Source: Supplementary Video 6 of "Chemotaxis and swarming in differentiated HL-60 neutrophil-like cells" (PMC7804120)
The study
The authors differentiate the human leukaemia line HL-60 into neutrophil-like cells (dHL-60) and compare their migration with that of primary human neutrophils, using tapered microchannels and glass slides micropatterned with zymosan particle clusters. They also test drugs acting on LTB4 receptors or LTB4 synthesis.

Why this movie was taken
It appears to be the untreated control for the drug movies; the text points to DMSO-differentiated cells. Blue is Hoechst, marking nuclei. The caption describes four zymosan spots, 140 µm in diameter and 1 mm apart, marked by broken red circles on a fibronectin-coated surface; no circles are visible in the first or last frame, and it is unsure whether all four spots are in view. Single panel; the printed clock (h:min:s) runs from 00:00:00 to 02:55:00. Red text overlays are the authors' annotations. Scale bar 50 µm. The caption closely resembles that of Video 4, so the match rests on the file number.

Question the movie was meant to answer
How do untreated dHL-60 cells move and distribute relative to the zymosan clusters over time?

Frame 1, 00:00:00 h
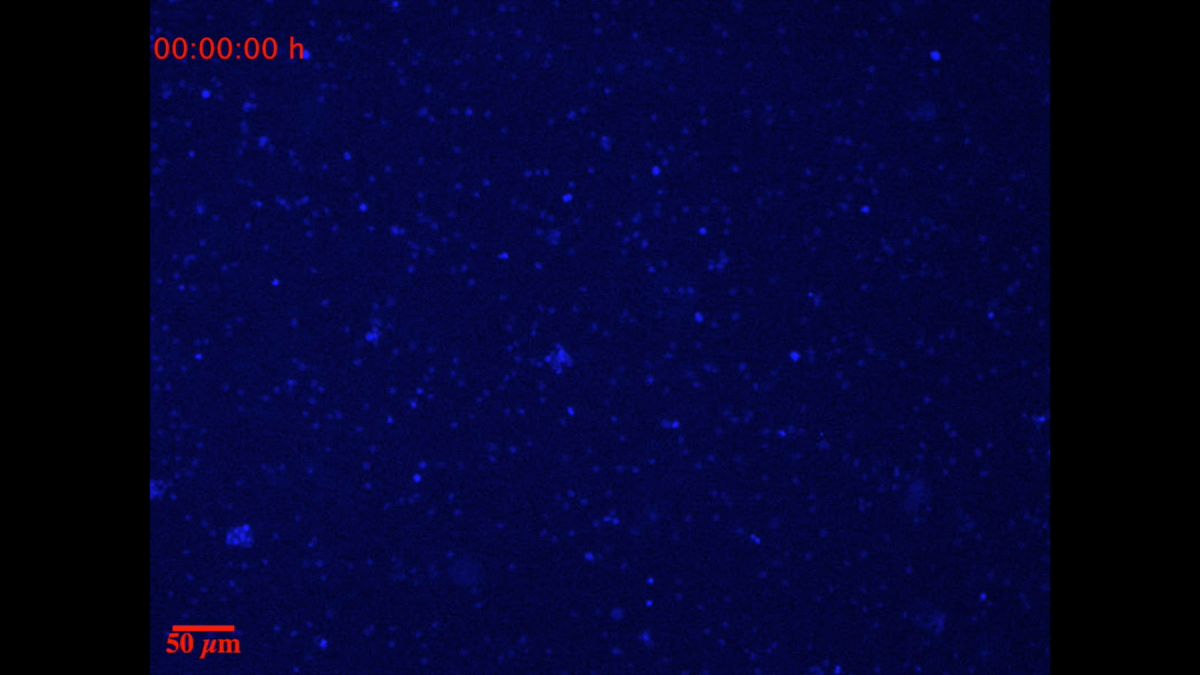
These are neutrophil-like cells, HL-60 leukaemia cells probably differentiated with DMSO, spread over fibronectin patterned with zymosan, a β-glucan-rich yeast wall particle that stands in for a fungal target. In primary neutrophils, Dectin-1 and complement receptor 3 recognise zymosan. The first cells to engage it make LTB4 through 5-lipoxygenase, and LTB4 acting on BLT1 recruits more cells, which release more LTB4: the positive feedback called swarming. The movie asks whether undrugged dHL-60 cells run that relay, giving a baseline for blocking LTB4 receptors or synthesis.

At time zero the population looks unrecruited. Hoechst-stained nuclei lie scattered, mostly singly, across the whole field, with no dense accumulation on the scale of a 140 µm spot. A few compact clumps, about 20 µm across, already exist; they could be cells that stuck together before or during loading, or early contacts with zymosan, and one frame cannot separate these. A minority of nuclei are much brighter, possibly condensed chromatin in dying cells, higher DNA content or better focus. Hoechst shows neither cell polarity nor the zymosan itself, so spot positions must be inferred. By the printed scale bar the field is under 1 mm wide, so it should not hold all four spots.

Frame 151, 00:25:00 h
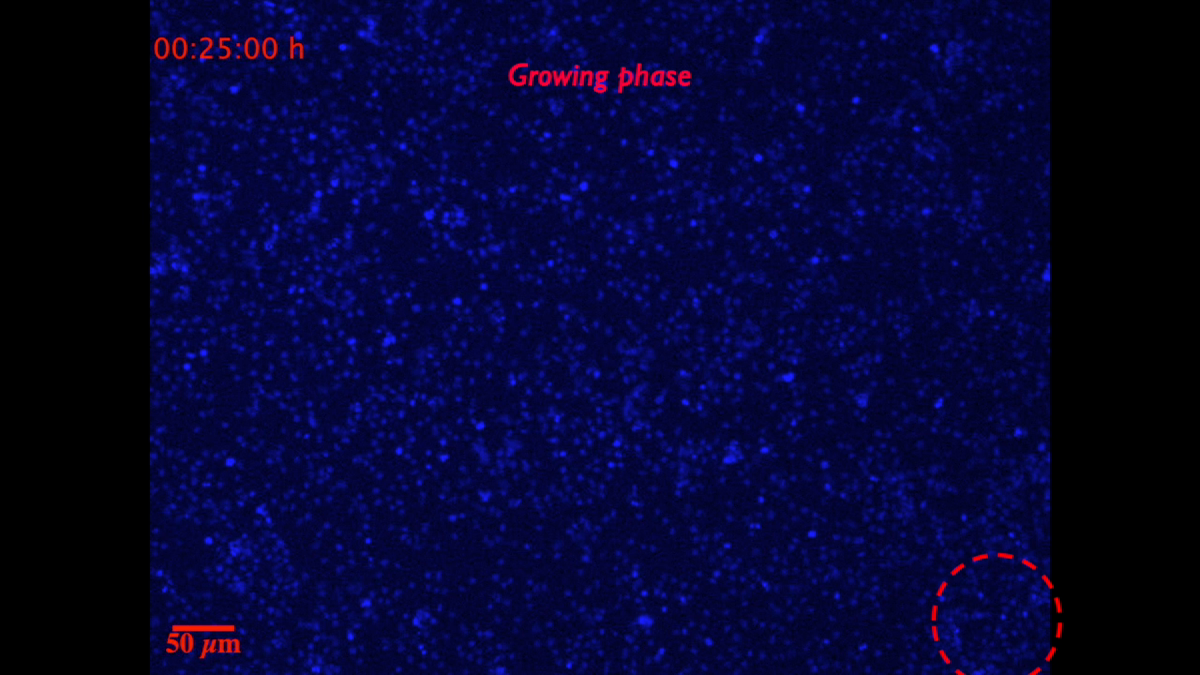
The dHL-60 population is mainly arriving on the surface, and a swarm is not yet distinguishable. Detectable nuclei become roughly two and a half to three times as numerous throughout the field within 25 minutes, most steeply in the first 15. Division is far too slow for this, and recruitment to a spot should concentrate cells locally. Most cells are therefore probably sedimenting from suspension and attaching to fibronectin; the fading background haze fits this, though continuing Hoechst uptake could add to the count.

The authors' circle now marks one zymosan spot. Nuclei accumulate inside it, but at about the density of the surrounding cells, so the "growing phase" label, which replaces "scouting phase" by 15 minutes, is not yet matched by clear enrichment. Contacting cells could already be making LTB4, but Hoechst cannot show it.

The compact clumps seen at time zero loosen or disappear while smaller groups form elsewhere, making loosely stuck, settling cells likelier than stable zymosan contacts.

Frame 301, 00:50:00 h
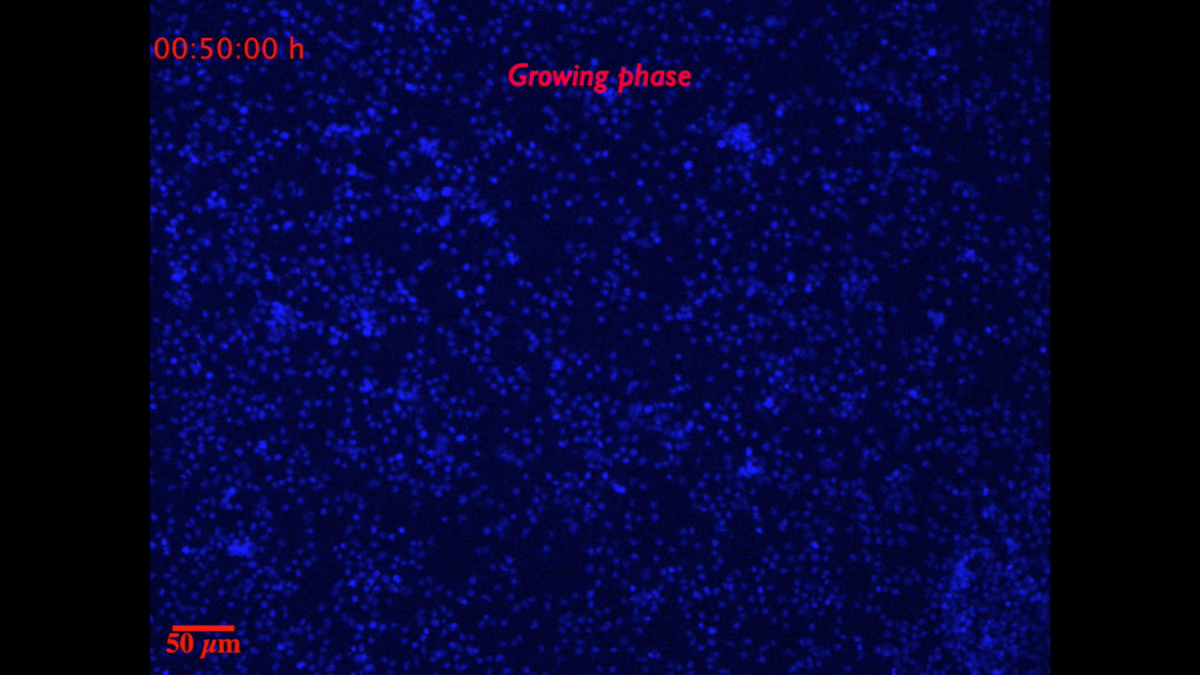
The dHL-60 cells are now accumulating selectively at the zymosan spot, the first good match to the "growing phase" label. Nuclei there begin to stand out around 30 to 35 minutes and by 50 minutes are clearly denser than their surroundings, with a tight group near the spot's upper-left margin. General settling can no longer explain this, because density elsewhere does not rise comparably. Cells touching zymosan probably stop and adhere, and LTB4 from them may draw in neighbours. Random crawling followed by capture would also enrich the spot; directed cell tracks or the drug movies are needed to separate these.

Away from the spot, small clumps also gather, and several hold nearly the same position for 15 to 20 minutes. This weakens my earlier reading of clumps as merely loose, settling cells: some may surround stray zymosan or dying cells, or adhere to one another. They stay far smaller than the spot accumulation.

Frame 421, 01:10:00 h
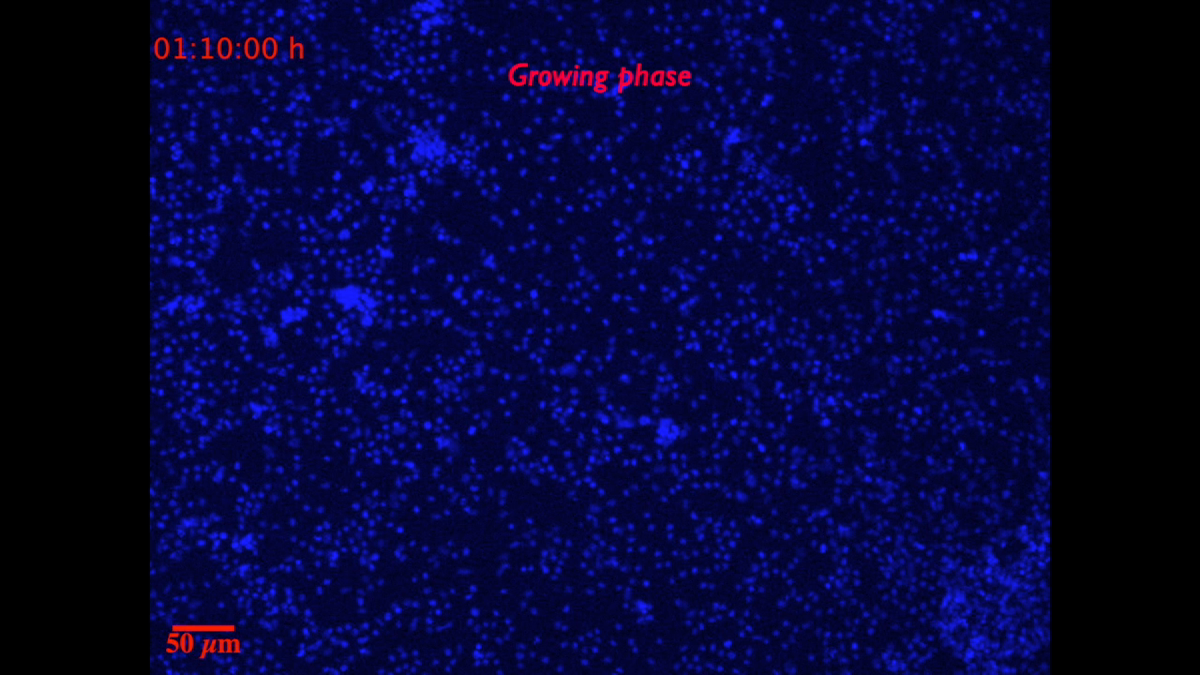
The dHL-60 cells keep loading the zymosan spot, so its accumulation is sustained. Nuclei go from a loose patch to a tightly packed area with a clear margin, most of the gain coming by about 65 minutes, and density just outside that margin also rises. Most nuclei there can still be told apart, which suggests cells are mainly being held across the zymosan-coated surface, with little piling up yet. Zymosan-triggered adhesion, possibly with LTB4 drawing in neighbours, would produce this.

Away from the spot, cells gather into tighter clumps whose nuclei overlap, and these turn over. Two on the side of the field far from the spot grow, one of them abruptly compacting by 70 minutes; another forms mid-field within about five minutes, while two present at 50 minutes shrink or disperse. Such rapid assembly suggests active crawling and perhaps brief local LTB4 signalling, as in the transient swarms reported in mouse tissue, but cell-cell adhesion or stray zymosan could also contribute. Their dispersal shows that clumping alone does not secure lasting retention.

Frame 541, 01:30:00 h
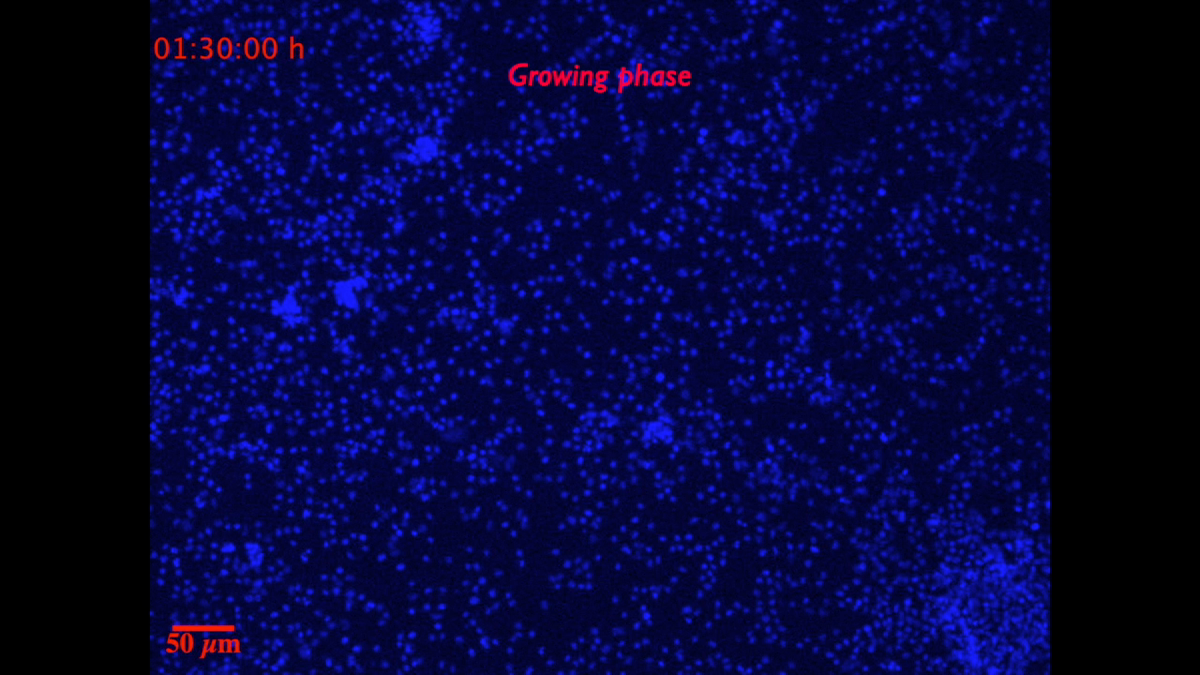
The dHL-60 cells keep accumulating at the zymosan spot, and they now appear to crowd onto one another as well as cover it. At 70 minutes most nuclei there could be told apart; the gain is gradual, and by 90 minutes nuclei overlap in bright patches inside the spot, although this frame is slightly brighter overall. The crowded collar on the field-facing side also widens, with density falling off outward. Late arrivals may be stopping against cells already held there, or LTB4 may be drawing them in; a graded collar fits both.

Away from the spot, the main clumps keep their positions for the full 20 minutes while their size and packing change: one compacts by 80 minutes then loosens, and the mid-field one swells by 75 to 80 minutes then shrinks. My emphasis on turnover therefore needs tempering: these sites persist, probably anchored by stray zymosan, dying cells or mutual adhesion, while cells probably come and go. None approaches the spot's growth, so a large zymosan target seems to favour sustained accumulation.

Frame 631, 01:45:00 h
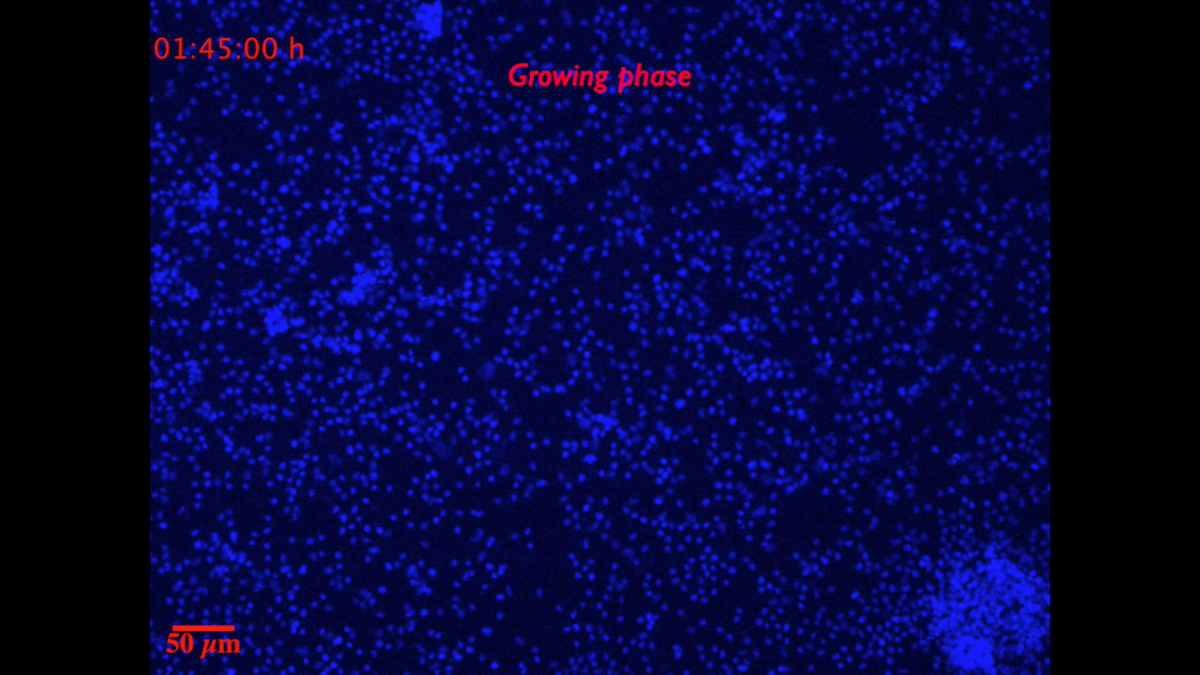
The dHL-60 cells at the zymosan spot are now consolidating into a compact mass as well as accumulating. Over 15 minutes nuclei pack more tightly across the spot, and near its lower margin a streak of crowded nuclei thickens steadily into a core where single nuclei can no longer be resolved. Meanwhile the field-facing collar thins and the edge sharpens, so some collar cells have probably crawled inward, though others may have left. LTB4-guided movement plus integrin-mediated cell-cell adhesion, both needed for neutrophil clustering in mouse tissue, could produce this; a locally denser zymosan deposit or dying cells with condensed chromatin could also brighten the core.

Away from the spot, the mid-field clump loosens within five minutes and a compact upper clump disperses more gradually, while another near the field edge tightens. This corrects my last note: these sites are less persistent than I suggested, making a lasting zymosan anchor unlikely for those that dissolved. Their cells probably remain motile, and only the large target has shown sustained growth.

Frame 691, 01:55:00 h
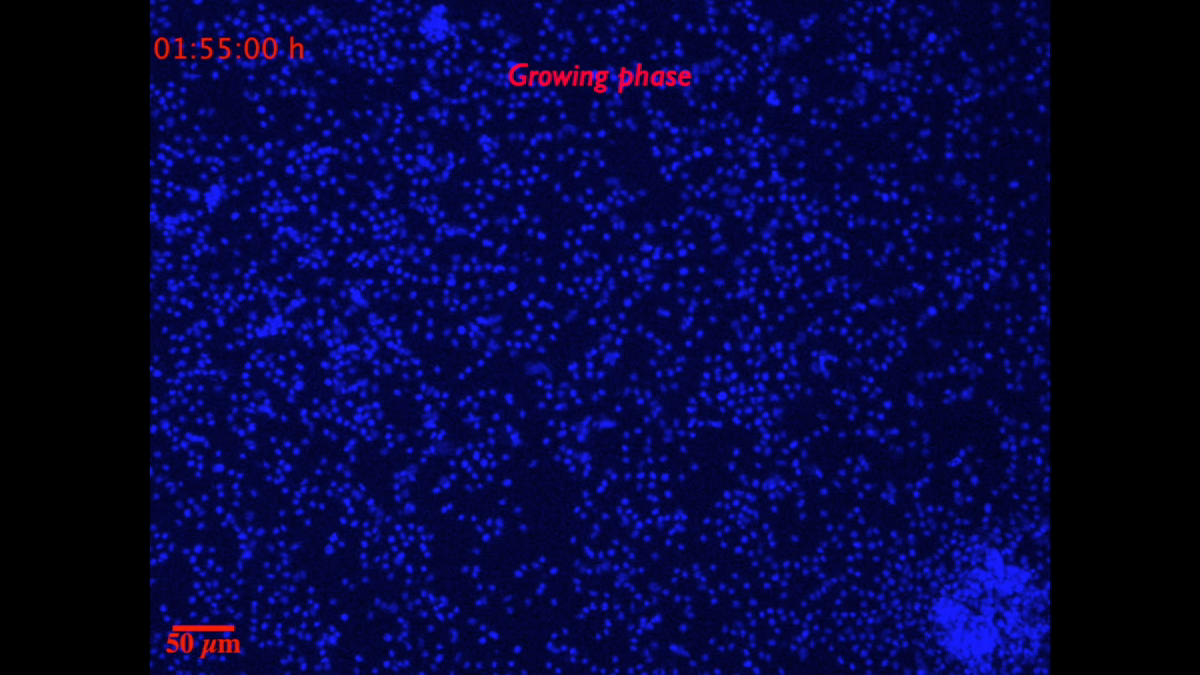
The dHL-60 cells at the zymosan spot are now pulling together into a multilayered aggregate, probably by rearranging as much as by recruiting. At 105 minutes only the lower core was too crowded to resolve single nuclei. Within five minutes that packing extends up the field-facing side, and by 115 minutes it reaches the top of the spot, while cells on the side away from the field become looser, with dark gaps between them. Cells probably crawl toward and adhere to their packed neighbours, perhaps guided by LTB4 released there. This spread makes a fixed patch of dense zymosan an unlikely sole cause of the core, though focus could exaggerate the brightness.

Away from the spot, the larger of two neighbouring clumps mostly disperses within five minutes and the other loosens, while a third retightens and the upper-edge clump persists. Overall field density changes little, so these cells probably just rejoin the scattered population, again showing weak retention without a large target.

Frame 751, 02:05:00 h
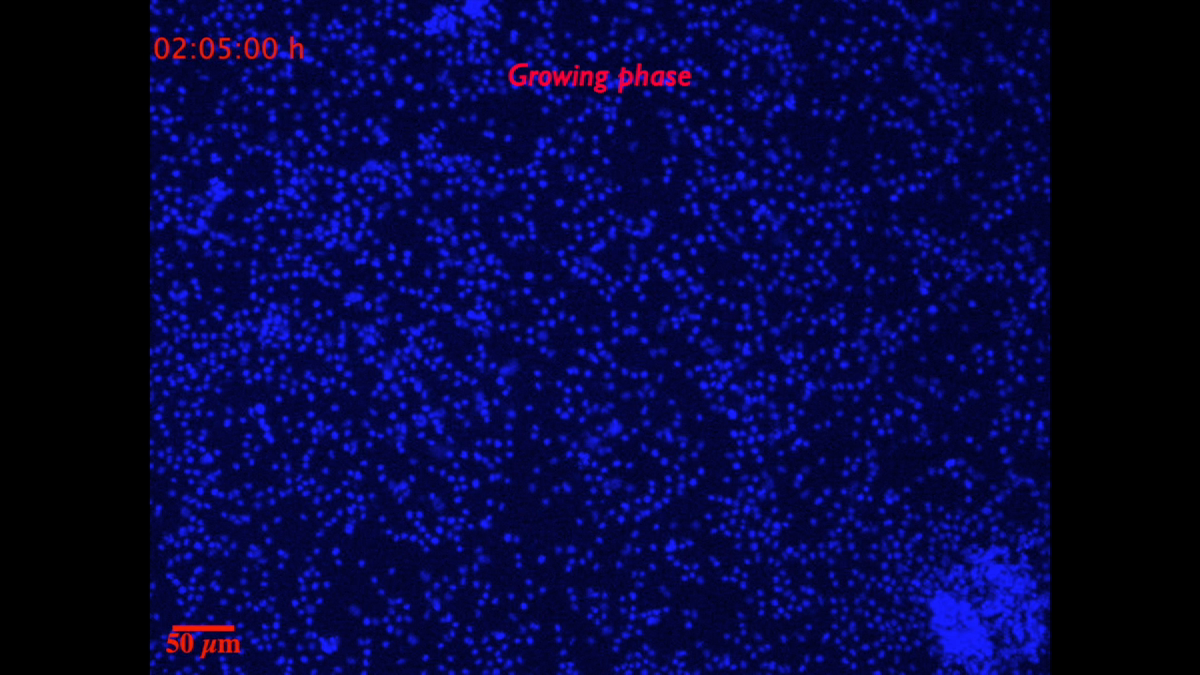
The dHL-60 aggregate on the zymosan spot is now mostly rearranging, with little outward growth. At 115 minutes tight packing ran from the lower core up the field-facing side to the top. By 125 minutes the upper part has opened into patches with dark gaps, while the lower field-facing core has become broader and more solid and cells on the far side pack more closely. So my last note overstated steady consolidation: the upper packing was partly reversible. Cells inside the aggregate probably stay motile, letting go of some neighbours and adhering to others, perhaps as local LTB4 sources shift; a focus change could mimic some of this. Continued recruitment cannot be excluded, because nuclei in the core are uncountable.

Away from the spot, the upper-edge clump loosens by 120 minutes, and a second dense group then appears beside it, by splitting or by arrival from beyond the view. Another clump on the side far from the spot spreads into separate nuclei, again suggesting weak retention.

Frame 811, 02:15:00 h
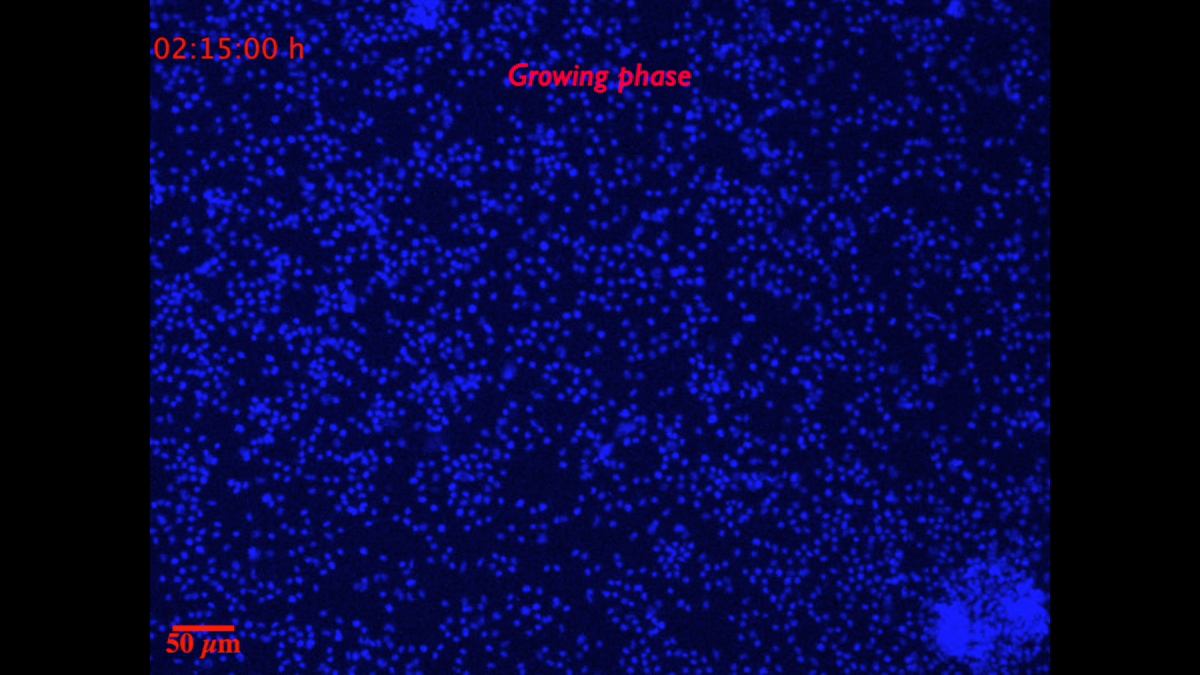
The dHL-60 aggregate on the zymosan spot is reorganising from one dominant core into two. At 125 minutes the tightest packing was the broad, lower field-facing core. By 135 minutes that core has become smaller and more compact, and cells on the side away from the field have packed into a second focus where single nuclei no longer resolve. Between and above the two, nuclei can mostly be told apart. Packed cells probably remain motile and re-adhere around more than one LTB4 source, but uneven zymosan, dying cells or focus could also create two bright foci. The spot's overall extent changes little, while cells on its field-facing approach look somewhat denser, compatible with continued recruitment or with cells released from the core.

Away from the spot, the paired upper-edge groups become a single compact clump, by merging or by one dispersing. A second, smaller clump appears at the same edge, above the spot, by 135 minutes; the view cuts it off, so cells could be gathering on something just outside. On the far side, small clumps loosen and re-form nearby within five to ten minutes, so local cell-cell contacts still do not build sustained accumulation.

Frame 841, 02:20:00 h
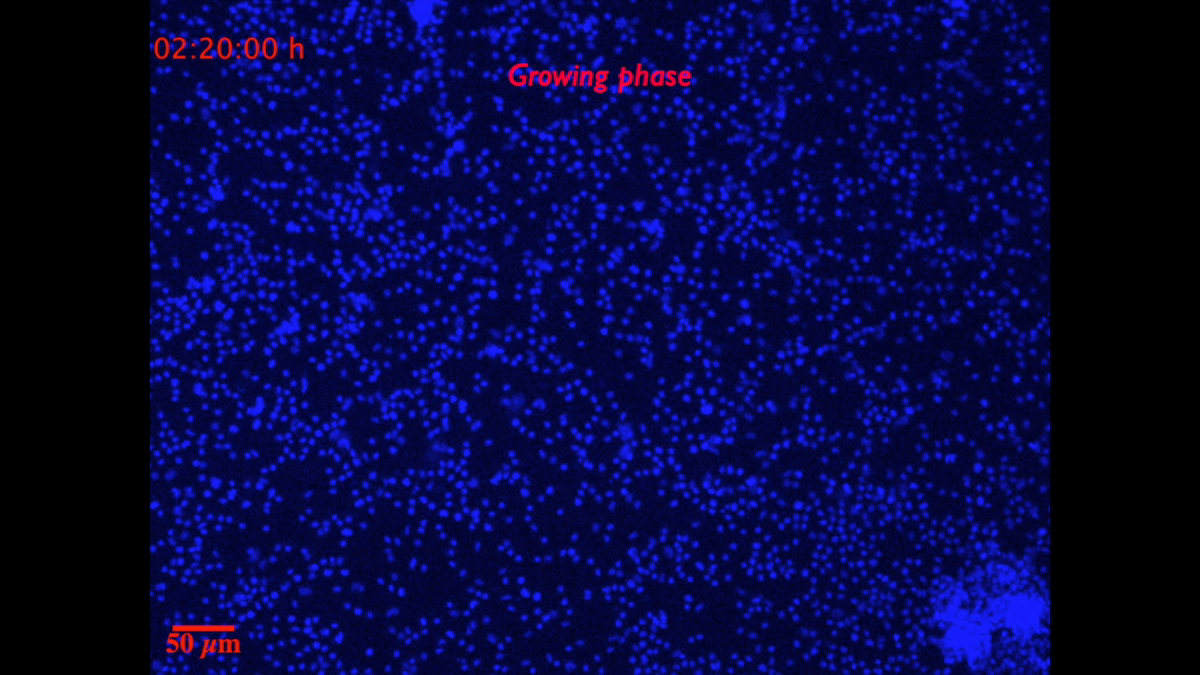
The dHL-60 aggregate on the zymosan spot keeps two dense cores, but the balance between them shifts within five minutes. The core on the side away from the field enlarges and becomes more solid, while the field-facing core loses its sharp, compact form and spreads toward the middle of the spot; a gap with fewer nuclei still separates the two below. The spot's overall extent barely changes, so cells are probably redistributing and re-adhering inside it, although stacking or a slight focus change could alter how solid each core looks. The persistence of two foci makes a momentary fluctuation less likely.

Away from the spot, the scattered cells exchange neighbours almost everywhere, while the spot and the tightening upper-edge clump stay put. That argues against whole-field drift and for active crawling, though single cells cannot be followed across a five-minute gap. Several small clumps on the far side dissolve and others condense, again without sustained growth.

